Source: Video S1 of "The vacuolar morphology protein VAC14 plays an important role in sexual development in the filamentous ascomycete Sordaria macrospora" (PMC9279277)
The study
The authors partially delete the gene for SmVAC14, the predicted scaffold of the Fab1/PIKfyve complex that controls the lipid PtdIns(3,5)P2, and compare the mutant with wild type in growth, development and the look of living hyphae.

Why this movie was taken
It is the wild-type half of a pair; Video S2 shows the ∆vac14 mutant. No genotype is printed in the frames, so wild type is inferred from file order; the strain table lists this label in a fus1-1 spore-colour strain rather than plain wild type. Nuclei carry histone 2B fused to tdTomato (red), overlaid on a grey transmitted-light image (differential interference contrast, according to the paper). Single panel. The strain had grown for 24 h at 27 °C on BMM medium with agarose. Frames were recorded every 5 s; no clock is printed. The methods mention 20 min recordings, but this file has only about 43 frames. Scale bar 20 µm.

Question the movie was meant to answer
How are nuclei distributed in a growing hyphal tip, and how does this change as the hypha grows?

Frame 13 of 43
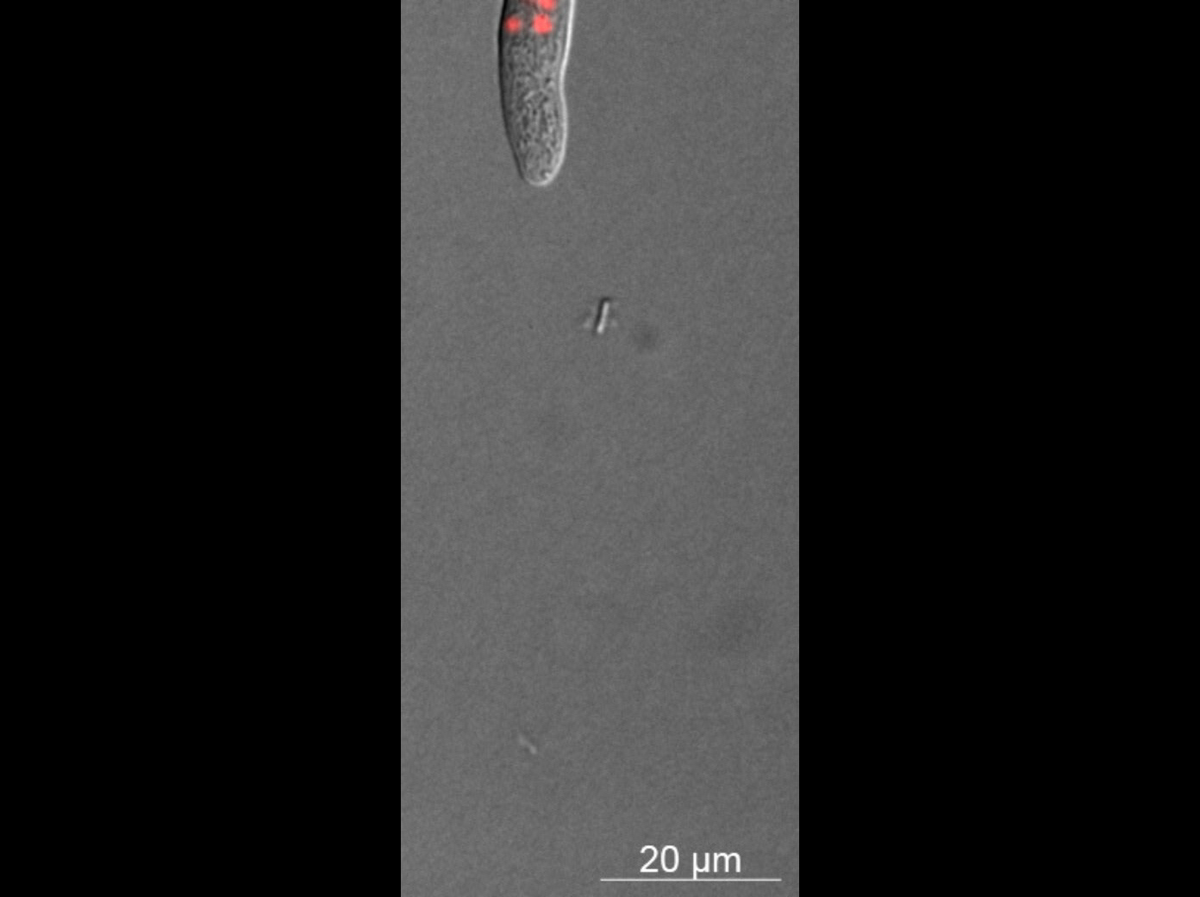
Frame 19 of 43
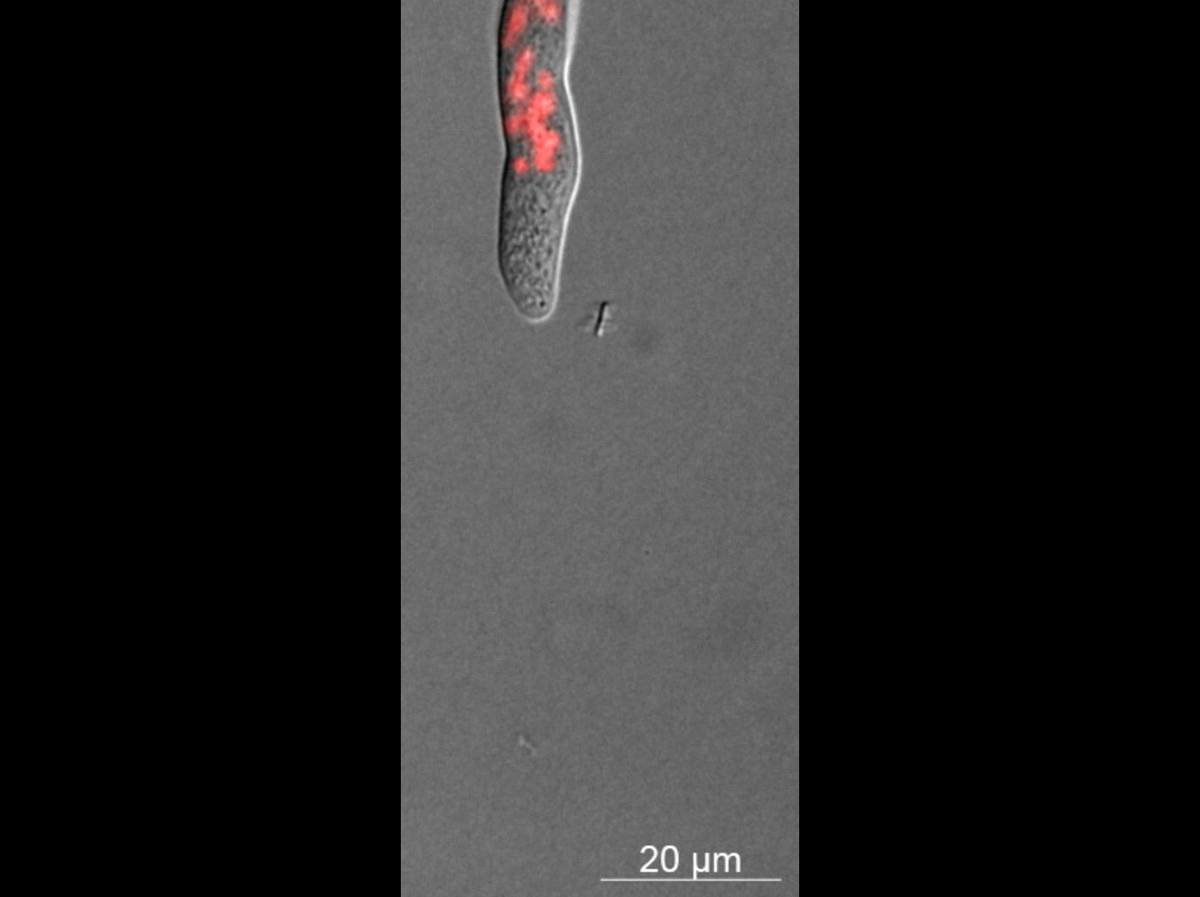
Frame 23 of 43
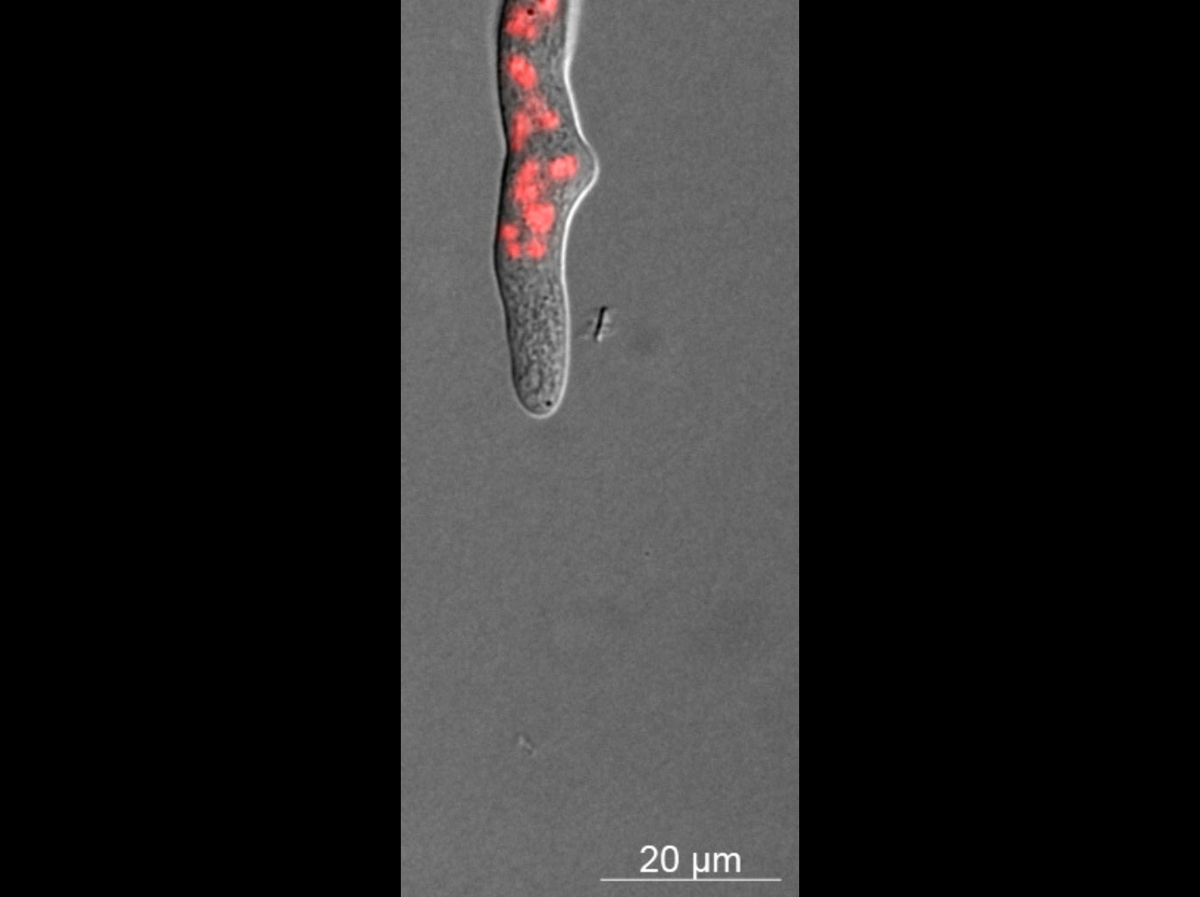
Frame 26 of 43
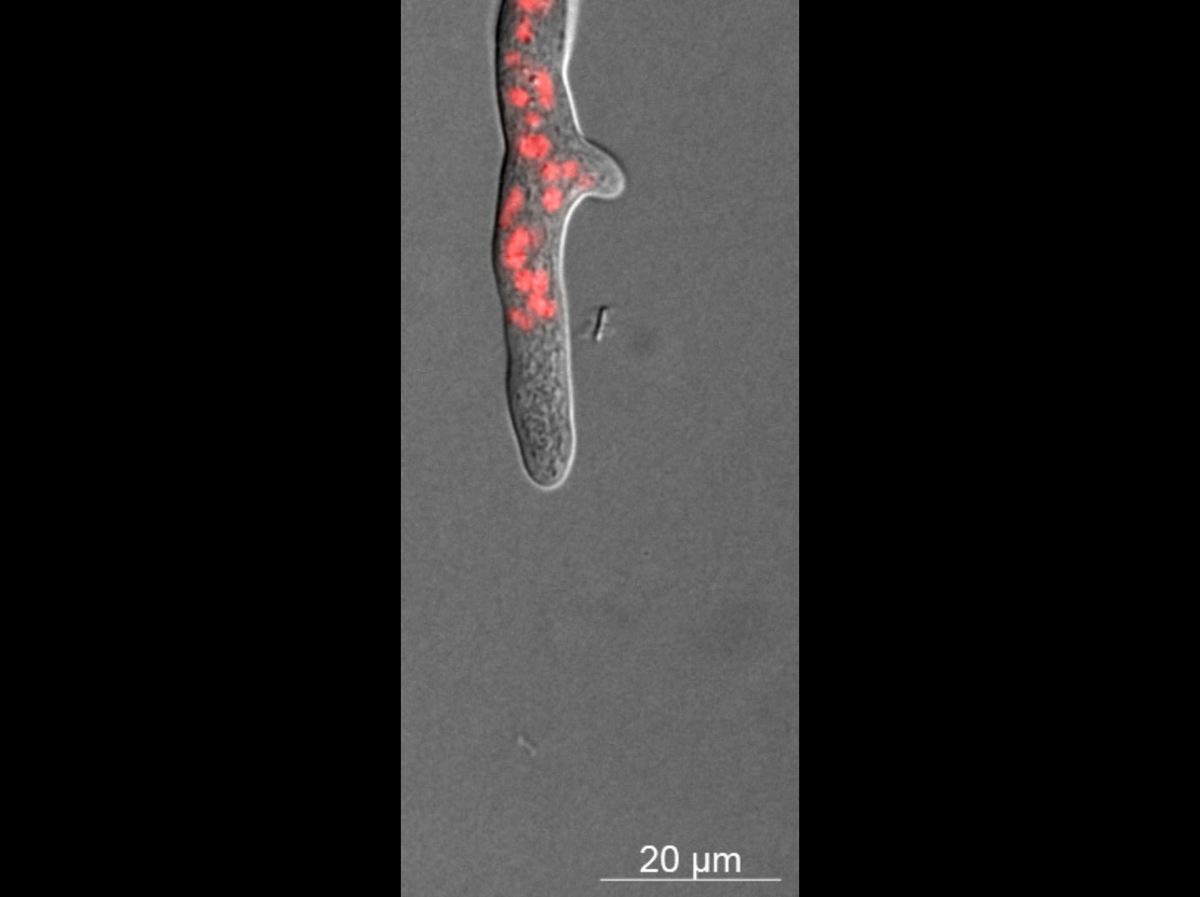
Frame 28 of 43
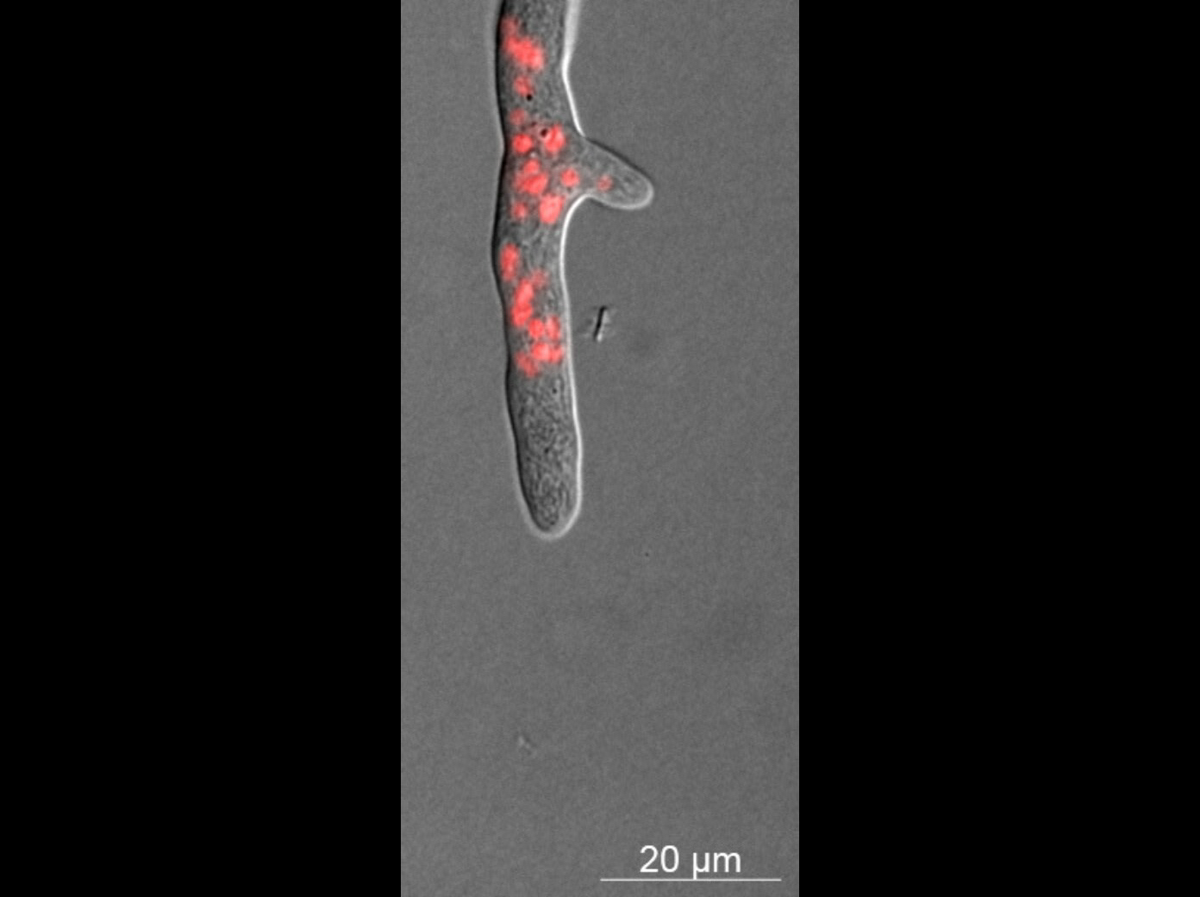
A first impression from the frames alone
A branch starts at a set-wall shoulder just as the nuclear front reaches it, without slowing the parent tip. Seen: the convex flank keeps its outline through about frames 16-19. The leading H2B-tdTomato nuclei draw level with it near frame 19, and the wall swells from frames 20-21. One nucleus then turns sideways into the bulge by frame 23. The main apex had passed this site around frames 12-13, so wall roughly 35-40 s old yields again. The parent keeps about 0.5 µm/s. Known: in Neurospora, apical branching usually disturbs the parent tip, while lateral branching does not and normally occurs farther back; this event is very close to the tip yet leaves it undisturbed. Inference: the arriving nuclei or their microtubules could help choose or trigger the site, or curvature could mark it with nuclear arrival coincidental. The notes mention the nearby nucleus but not that the front's arrival and the onset of swelling coincide within about one or two frames.

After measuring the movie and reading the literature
Side branch starts as leading nuclei pass by
In both filmed fungal hyphae a side branch began to swell quickly on the outer face of a bend 15 to 70 seconds after the leading nuclei drew level, but nuclei also passed three other bends without a branch in view, so their arrival alone does not start one.

What cannot be shown comes first: there are two hyphae, one branch each, no polarity or cytoskeletal marker and no manipulation. Cause and mechanism are untested.

A growing Sordaria hypha keeps a nucleus-free zone behind its apex, followed by a crowd of nuclei. In Video S1 the front trails the tip by 16.3-17.1 µm before the branch, and by 16.3-20.4 µm over the whole track. On the outer face of a bend, nuclear signal is zero at frame 18 and present at frame 19. The flank, creeping at 0.14-0.24 µm per frame, accelerates to 0.5-0.8 from frames 20-21, and a nucleus turns into the bulge by frames 22-24. The parent tip does not slow at onset; a 10% dip afterwards is unresolved.

Details change. The shoulder never stops moving. At onset it lies 20-22 µm behind the apex. The clock is wrong too: Fig. 3c carries times on frames I matched by eye to the movie, giving about 17 s per frame in S1 and 11.6 s in S2, not 5 s. Growth is then about 0.15 µm/s and the wall about 140 s old. Race-tube growth ratios favour this clock.

In the ∆vac14 movie nuclei arrive at frames 30-31, after slow creep has begun, and swelling accelerates at 35-36, about a minute later. So nuclei precede fast swelling in 2 of 2 events, but the tight coincidence holds in 1 of 2.

Against a trigger, nuclei passed 3 of 4 measured bends in S1 without a branch in view. One of these is as sharp (0.63-0.65 µm) as the two branching sites were just before nuclei arrived (0.61 and 0.62 µm). Arrival was not sufficient, and curvature of that size was not sufficient either. These controls are imperfect: all met nuclei after the first branch had begun, which might inhibit neighbours; two are gentler, and the last was followed for only five frames.

The likeliest account is ordinary near-tip branching, with the nuclear front nearby by geometry. Published work places polarity or endocytic proteins at branch sites before or during emergence and microtubules entering an existing bulge. A permissive role for nuclei is not excluded but has low probability.

The paper shows both branches as stills in Fig. 3c without discussing their start in the passages found. The nearest paper opened, PMC8304394, leaves only the nuclear timing as new, and two events cannot support a rule. The frame-interval discrepancy is the most useful by-product.

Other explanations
A) Nuclei, their microtubules or dynein trigger or permit the branch (~15%). For: arrival precedes fast bulging in 2 of 2 events; in S1 a nucleus turns into the bulge. Against: 3 of 4 S1 bends unbranched despite nuclei; lags differ (1-2 against 4-6 frames); S2 creep starts first; the sideways turn accompanies or follows the bulge. In S2 I did not see a nucleus enter the branch, which is out of focus; one sits at its base in frames 53-63. Necessity is not tested.
B) A tip-steering disturbance that made the bend left polarity material on the convex side (~15%). For: 2 of 2 branches are on convex shoulders near the tip; in S2 the tip slows to ~5-6 px/frame around frames 15-20 (8-10 before) before swerving. Against: no slowing before the S1 bend (18-27 px/frame from frame 7); the branch follows tip passage by ~140 s (S1) or >200 s (S2); 3 other S1 bends gave none in view. No marker, so untested.
C) Focus or stage artefact (<1%): the outgrowth becomes a long branch.
D) Light damage: not testable. No debris lies at the S1 site.

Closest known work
Nearest: PMC8304394 (opened), S. macrospora with the same H2B-tdTomato marker and Arp1 dots near nuclei; in C. graminicola Arp1 gathers at a branch site before growth. Left as new: only the frame-by-frame timing of nuclear arrival against bulging, in two hyphae.
PMC6613077 (opened): N. crassa; microtubules enter an existing bulge at side openings; parental extension listed as reduced in lateral branching on agar. Differs: no nuclei; here no slowing at onset.
PMC12387980 (opened): endocytic patches at the emerging lateral protuberance; no nuclei.
PMC10881174 (opened): Tea1 and septin at branch sites before emergence, beside septa; no nuclear timing.
PMC6775453 (opened): oomycete nuclei rerouted into existing branches.
PMC5133687 (opened): review, no nuclear trigger in the branch passages; cites Mouriño-Pérez 2006 (microtubules in branching), not opened.
Only keyword passages of these papers were read, and classic branching papers outside open PMC were not available.

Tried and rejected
Debris as drift reference (moves ~9 px and returns). 5 s interval. 'Outline fixed in frames 16-19'. Bulge as a frame-21 refocus artefact. My earlier statement that all unbranched bends are gentler: wrong for the left bend. My earlier 'nearly constant 16-17 µm' gap: true for frames 13-20 only. Last-frame tip rows saturate at the image limits and are excluded. Late red area in S1 not used because of defocus. Peaks of 2 µm in the S2 shoulder scan lie at the branch, the tip or tracking failures and were not counted as bends.

